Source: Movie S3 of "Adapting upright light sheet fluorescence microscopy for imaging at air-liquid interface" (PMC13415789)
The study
The authors build a device that holds an air pocket inside a bath of medium, so that samples needing an air-liquid interface can be filmed live on an upright lattice light sheet microscope. They try it on mouse salivary glands, human epidermal cultures and adult fly brains.

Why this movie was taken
It is the epidermal test case. N/TERT-2G human keratinocytes were grown into an epidermal equivalent on a PTFE Transwell membrane (5 days at air-liquid interface), then inverted and imaged from the basal side through the membrane, at 37 °C and 5% CO2. No treatment. Magenta: mScarlet-I3-Keratin14 (keratin filaments). Green: ER-StayGold (endoplasmic reticulum). Single panel, 3D volume rendering in a box, deconvolved, gamma 1.5. The printed clock runs 0:00 to 29:34, read as min:s; volumes were listed as 23.0 s apart, but the spacing of the movie frames is unsure. The printed scale bar is 10 µm (the caption says 20 µm).

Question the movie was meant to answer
What, if anything, do the labelled cells of the culture do over the recording, and where in the volume?

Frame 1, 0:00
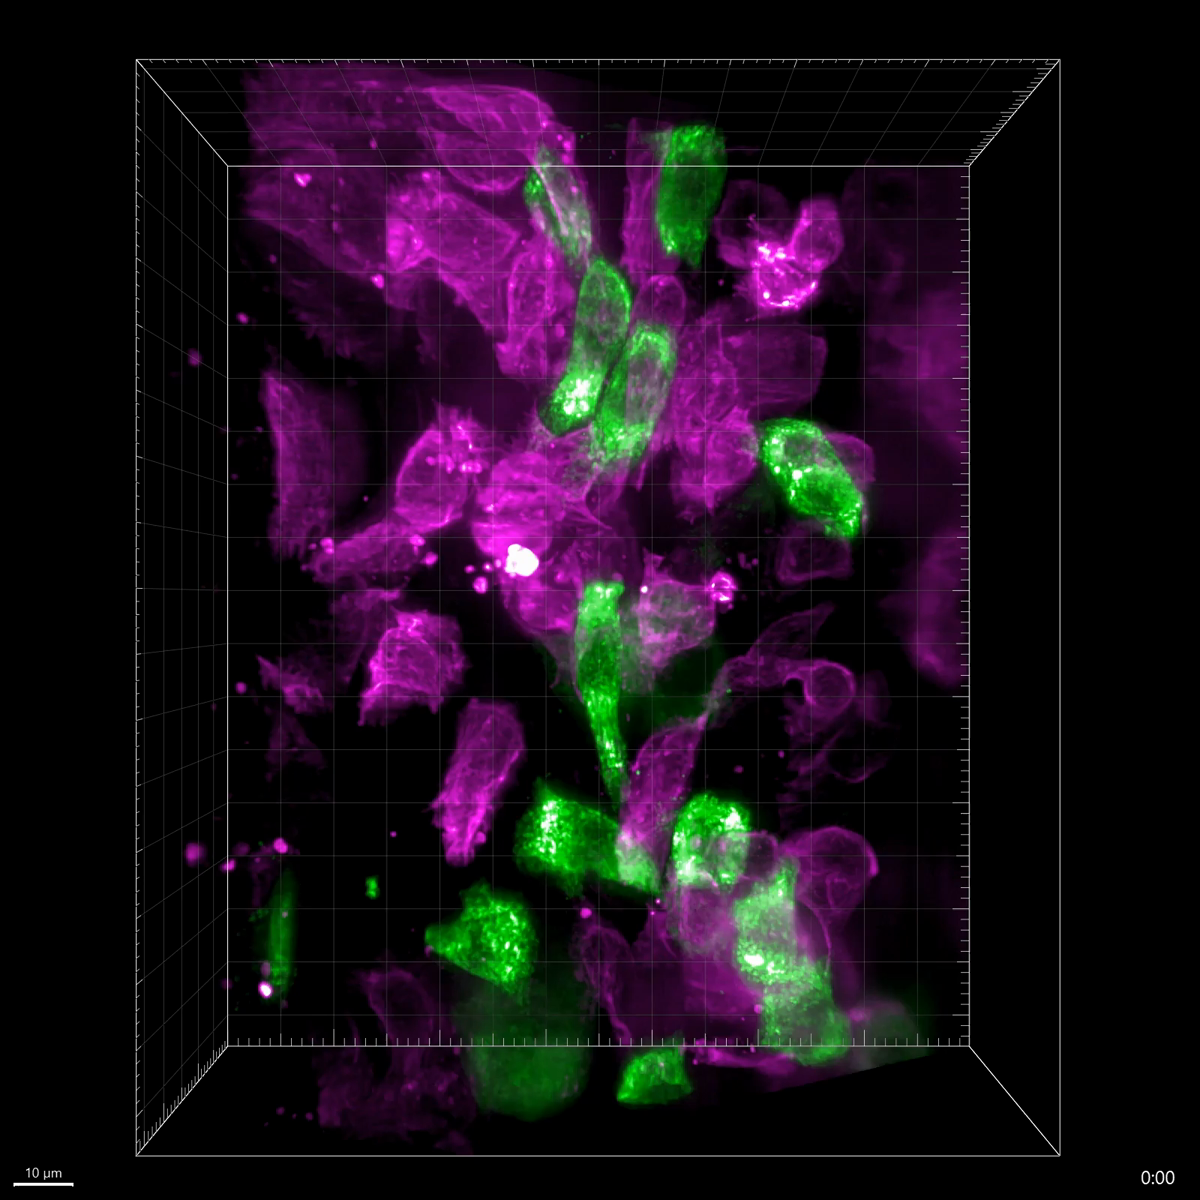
The culture is a human epidermal equivalent, in which basal keratinocytes on the membrane normally divide, and some of their progeny detach, move up and flatten toward the air-exposed surface. Keratin 14 pairs with keratin 5 in basal cells to form the filament network that resists mechanical strain and anchors to desmosomes and hemidesmosomes; the ER makes membrane and secreted proteins and stores calcium, a driver of differentiation. Filming live through the membrane, with air maintained on the other face, asks whether these cells migrate, change shape, divide or remodel their filaments within half an hour.

At the start, the labelled cells form a mosaic. Many carry fibrous K14 networks wrapping the cell body, others mainly ER-StayGold, and a few appear to hold both, although overlap in depth can mimic this. The dark spaces between them probably contain unlabelled neighbours, so they cannot be read as gaps. Shapes range from rounded or polygonal to strongly elongated, including a central ER-labelled cell tapering to a narrow tail, which could be migrating or simply squeezed between neighbours. Small, intense K14 bodies beside some cells may be keratin aggregates or fragments of dying cells. No cell shows an obvious mitotic figure, and one frame cannot reveal movement.

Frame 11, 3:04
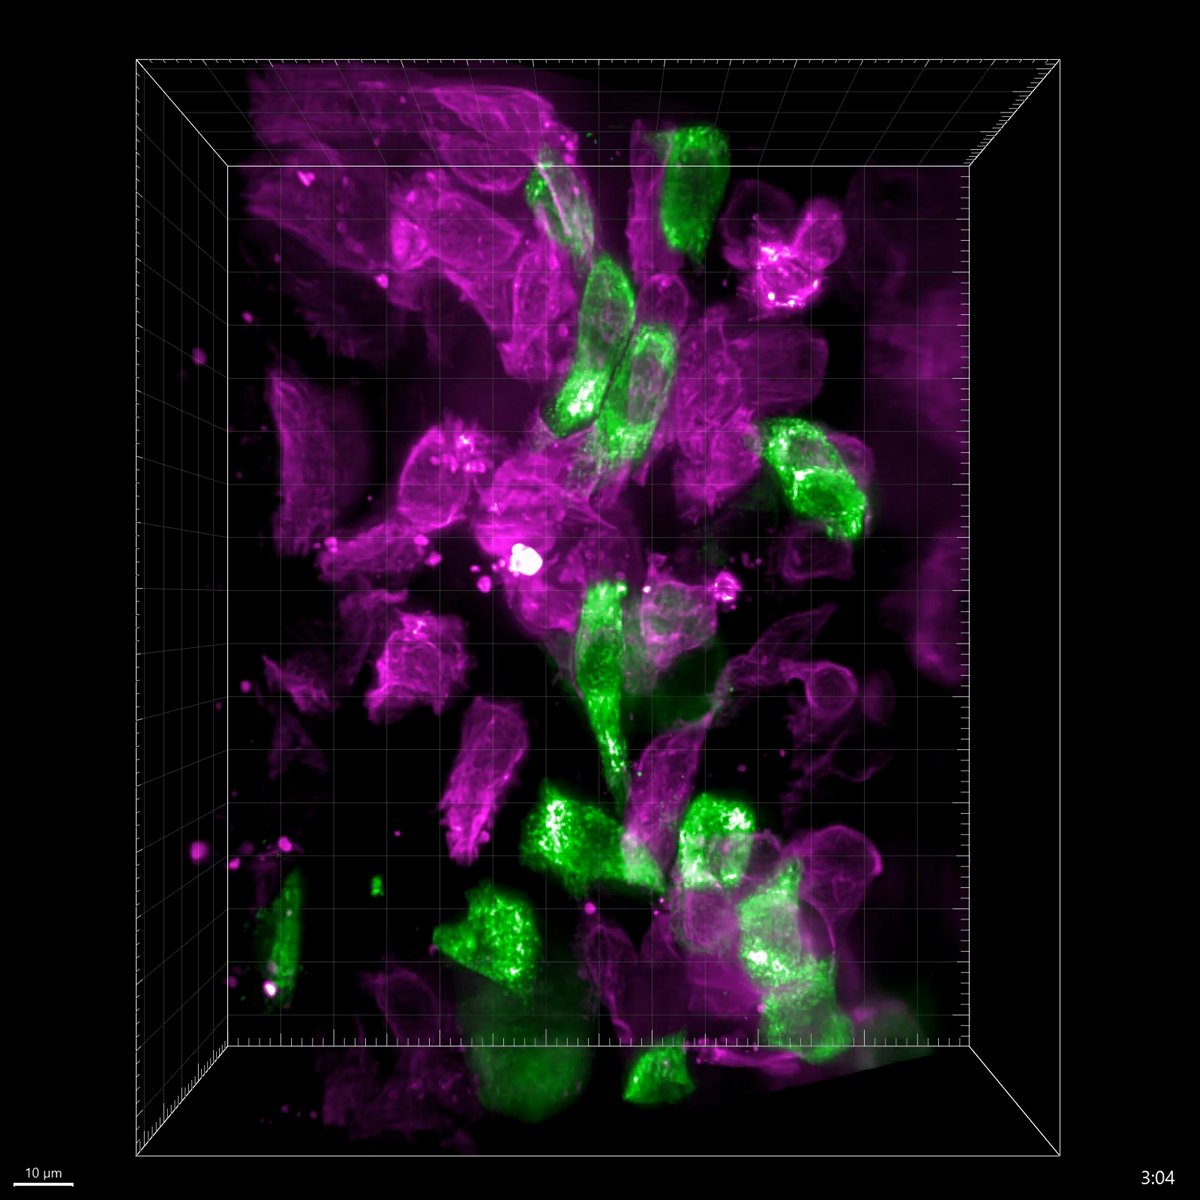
Most keratinocytes hold their places over these three minutes, but a few already draw in at their free ends. An elongated K14 cell beside the central K14 bodies loses about 1 µm at its free end, after allowing for drift, and the narrow lobe of the angular ER-labelled cell shortens by about half as much. Withdrawal of a protrusion, by lost adhesion or cortical contraction, is a likely cause. Many cells and the loose K14 bodies also shift the same way by under 1 µm; because cell-free fragments move too, that part is probably sample drift. The elongated central cell keeps its blunt end and narrow tail without advancing, which favours a wedged cell over a fast migrator.

Within several cells, dense ER-StayGold patches rearrange. Bright spots become more distinct in the central cell's tail, and one corner of its blunt end brightens. Such minute-scale change fits ER being pulled and remodelled along microtubules, as known in other cells, but small focus or tilt changes could contribute. The cell at the edge of the imaged volume shows more ER than before, probably because drift carries it further into view.

Most K14 networks keep their layout, as expected of junction-anchored filaments. No labelled cell divides or is visibly extruded.

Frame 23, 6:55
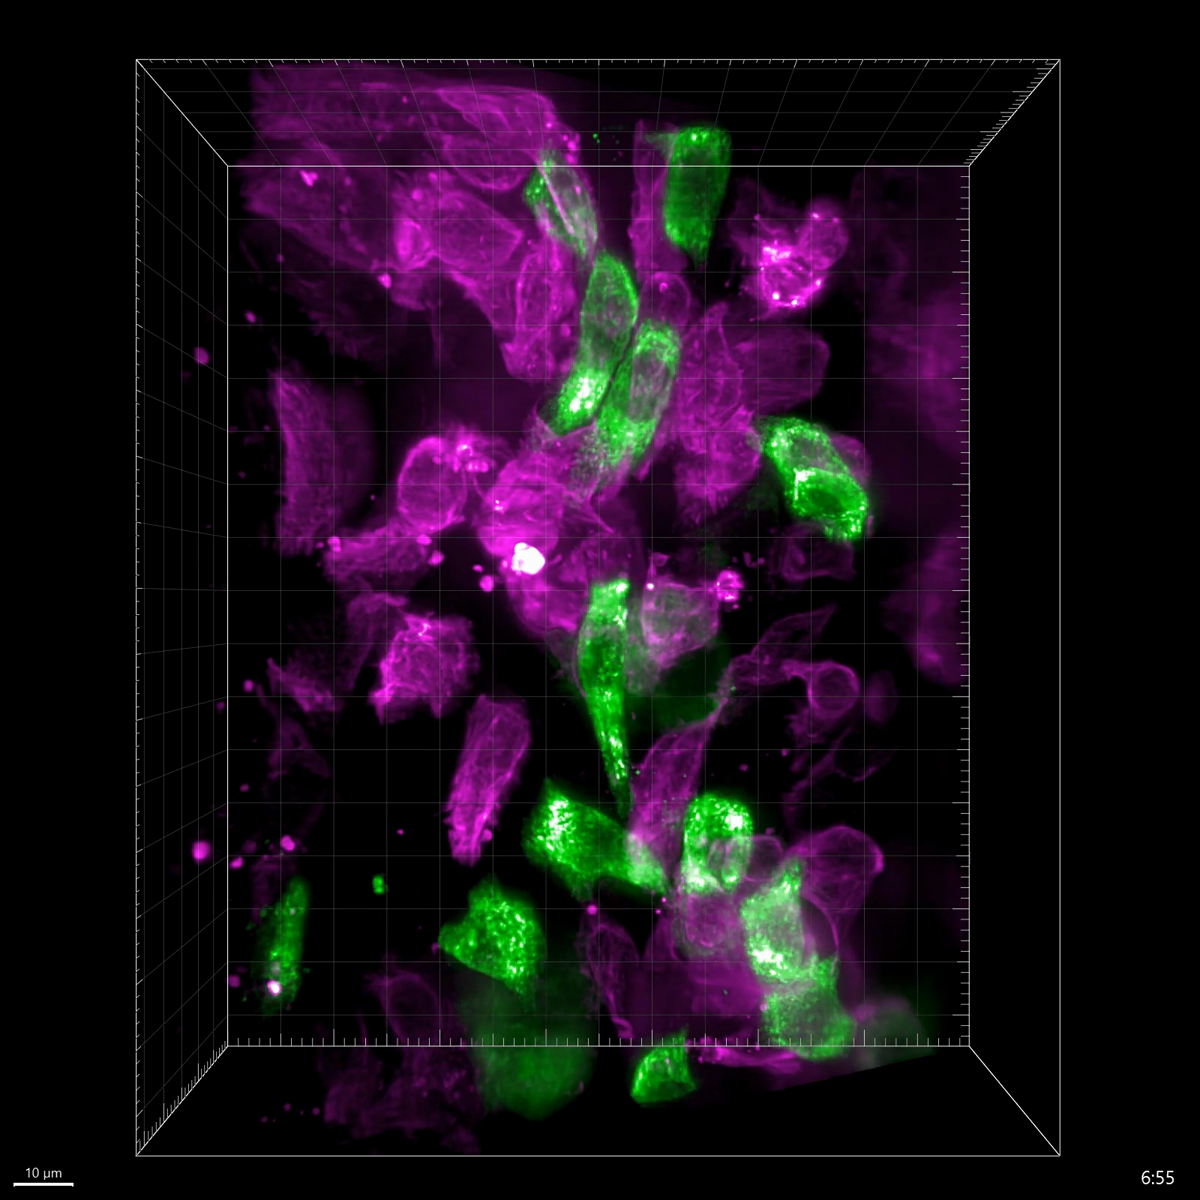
The keratinocytes stay in place while their ER reorganises, but one K14 outline does not survive the interval. A thin ring-like K14 contour next to the granular K14 cell at the far end of the culture dims and loses its smooth edge, and a bright K14 bar in that granular cell fades with it. The thin cell may be collapsing or sinking out of the imaged layer; general bleaching is slower and more even, so it does not explain this alone. Other K14 networks keep their main bundles.

In the elongated central cell, bright ER-StayGold leaves one corner of the blunt end and gathers in the other, and spots in the tail regroup although the tail's outline holds. In the rounded ER-labelled cell near the tail tip, dense patches shift around a dimmer interior; part of that interior lies behind a K14-labelled neighbour, so calling it the nucleus is a guess. Repeated change within steady outlines strengthens the case for ER remodelling, though slight tilt could explain some of it.

The lobe of the angular ER-labelled cell shortens a little more, by well under 1 µm beyond the drift. The common shift slows to about 0.5 µm in this interval. No cell visibly migrates past a neighbour, divides or is extruded.

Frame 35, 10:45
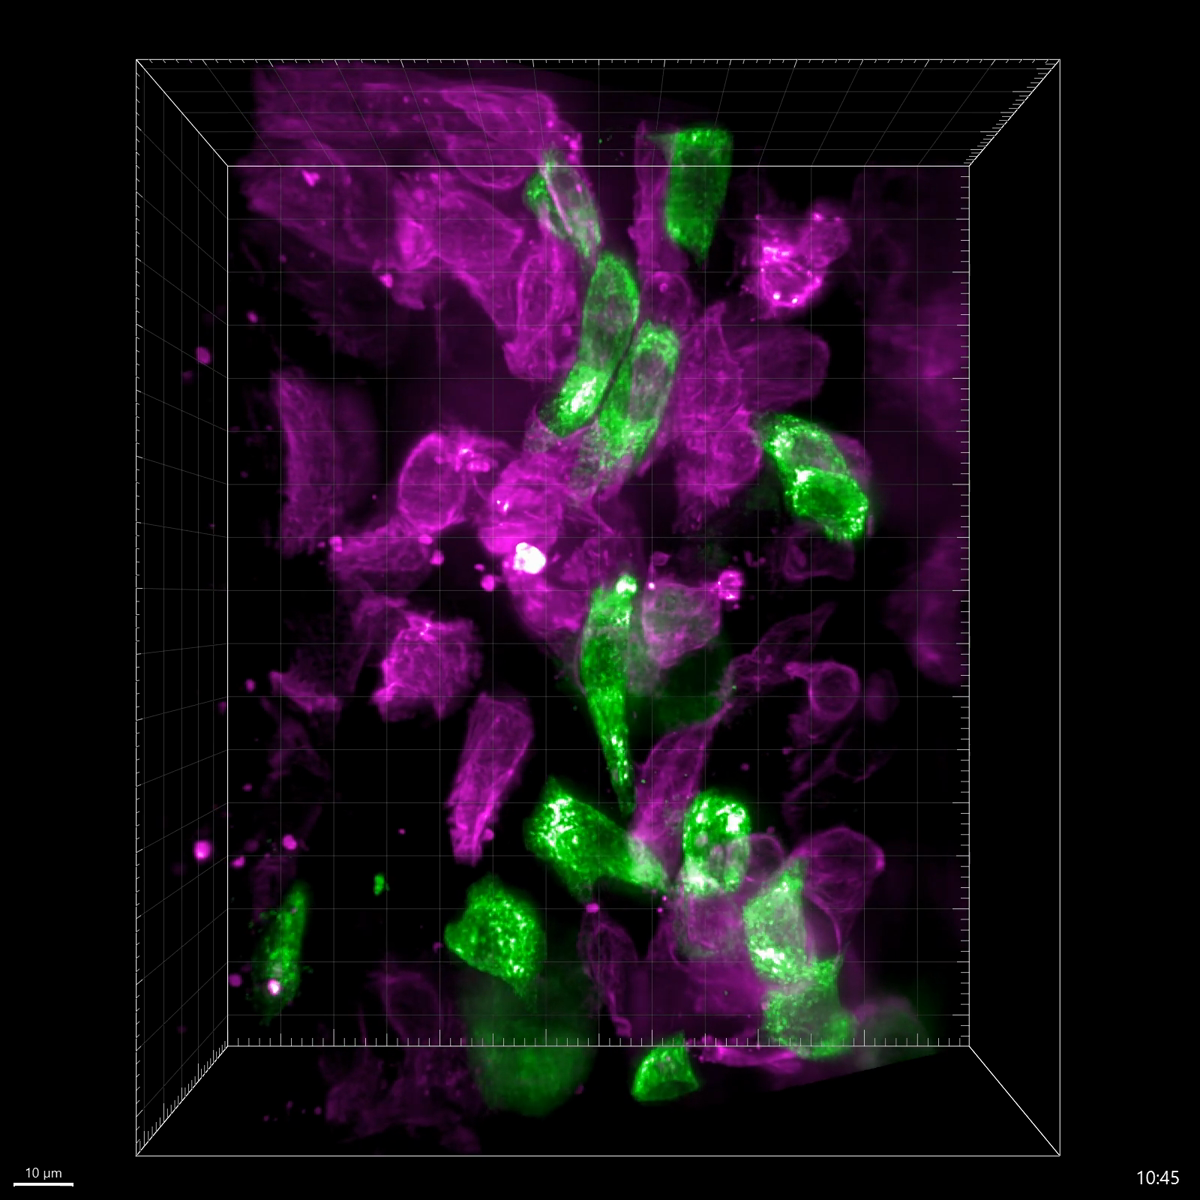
The elongated central keratinocyte is now reshaping its blunt end, the most striking change of outline so far. The squared end becomes lopsided: ER-StayGold builds up in the corner where it had begun to gather, which rounds into a bright knob about 3 µm across, while the other corner recedes. Because this builds in one direction while the tail stays in place, drift or tilt explains it poorly. Cortical contraction may be pushing ER-rich cytoplasm into a bleb-like bulge, or the edge may be partly retracting; without an actin or membrane marker these cannot be separated. The cell is changing shape locally rather than migrating.

The same slow drawing-in continues elsewhere: the angular ER-labelled cell's lobe and the free end of the elongated K14 cell each retreat by a little over half a micrometre beyond the drift.

In the rounded ER-labelled cell beyond the tail, the dim interior now looks like several pockets separated by ER. That weakens my reading of a single nucleus, but a K14-labelled neighbour overlaps the same half of the cell, so some of the apparent divisions may belong to it.

Most K14 networks keep their layout, and no labelled cell visibly divides.

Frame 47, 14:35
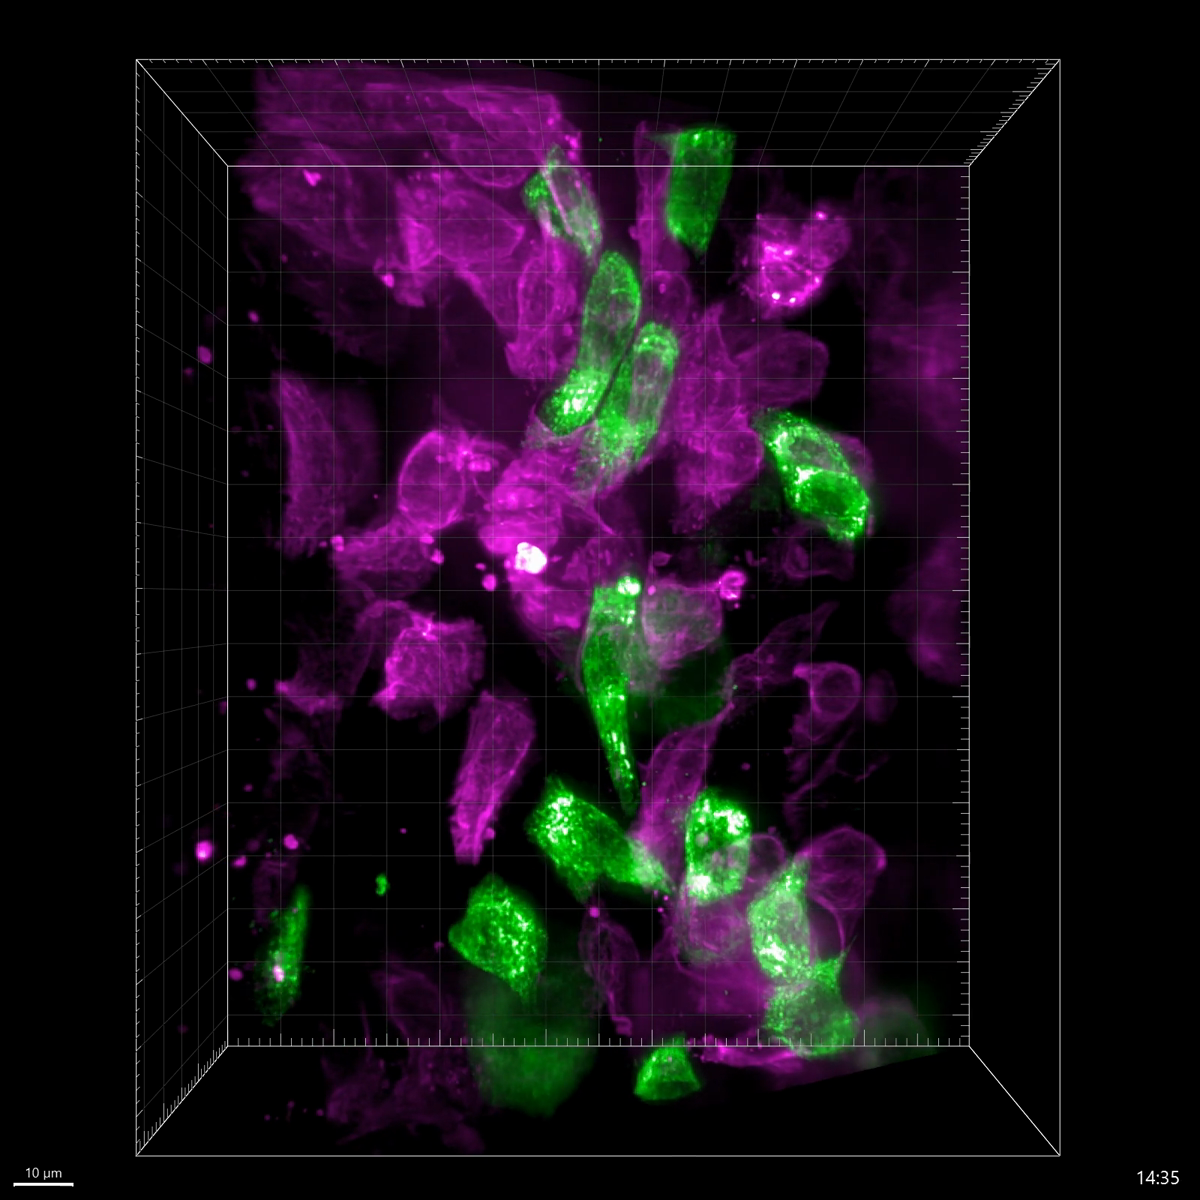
A K14-positive body is travelling along an ER-labelled keratinocyte at the edge of the imaged volume. It moves from near one end toward the middle, about 2.5 µm in under four minutes, while loose K14 bodies beside the cell shift by a tenth of a micrometre or so and the cell's ends move far less, so drift does not explain it. The body may be engulfed debris or a keratin aggregate carried inward: in another epithelial line, mutant K14 granules move inward with myosin at roughly 0.4 µm per minute [PMC7840912], a little slower than here. Debris sliding over the surface remains possible, since overlap in depth cannot prove it is inside.

In the elongated central cell, ER-StayGold partly refills the receding corner, and the end squares off while the knob persists. This favours reversible cortical reshaping over lasting retraction. ER spots in its tail lengthen into streaks along the cell's axis, consistent with microtubule-guided ER. The rounded cell gathers ER into coarser patches.

Other cells withdraw protrusions. The ER-labelled cell at the far end of the culture loses about 1 µm from its inner end, and a round K14 cell near the central cell shortens the arm it reaches toward its neighbours by over 1 µm. No division is visible.

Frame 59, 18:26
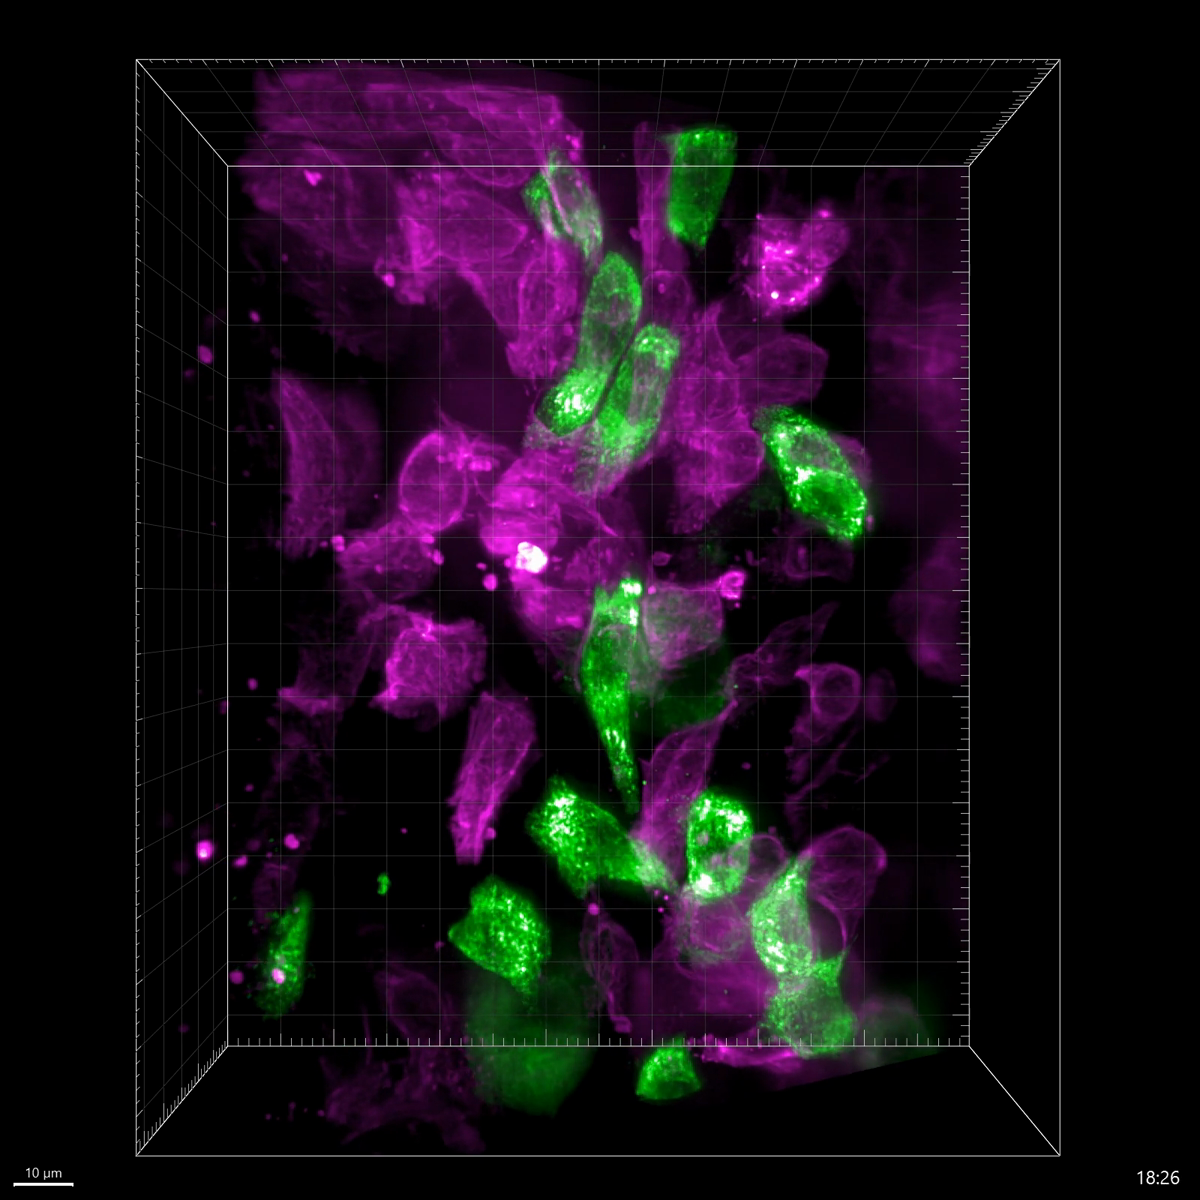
The K14-positive body's inward run ends: it stops near the middle of the edge keratinocyte and then slips back by about half a micrometre. Meanwhile that cell's ER-StayGold outline shortens by 1.5 to 2 µm, almost entirely at the end farther from the body, while the nearer end holds. Nearby loose K14 bodies barely move, so common drift explains this poorly. The cell may be contracting, or ER may be withdrawing from that tip; without a membrane marker these look alike. A stop and slight reversal fits intermittent transport, or cargo shifting with cytoplasm as the cell changes shape, and still does not prove the body is inside.

In the elongated cell, the knob persists while a notch opens beside it and the opposite corner thins to a point, so its blunt end fluctuates rather than advances. ER patches gather beneath the knob and the tail's streaks regroup, but the tail tip stays put.

The elongated K14 cell draws in its free end by about another micrometre, becoming more compact, and the far-end ER-labelled cell also keeps shortening. Most other K14 networks keep their layout, and no labelled cell visibly divides or changes neighbours.

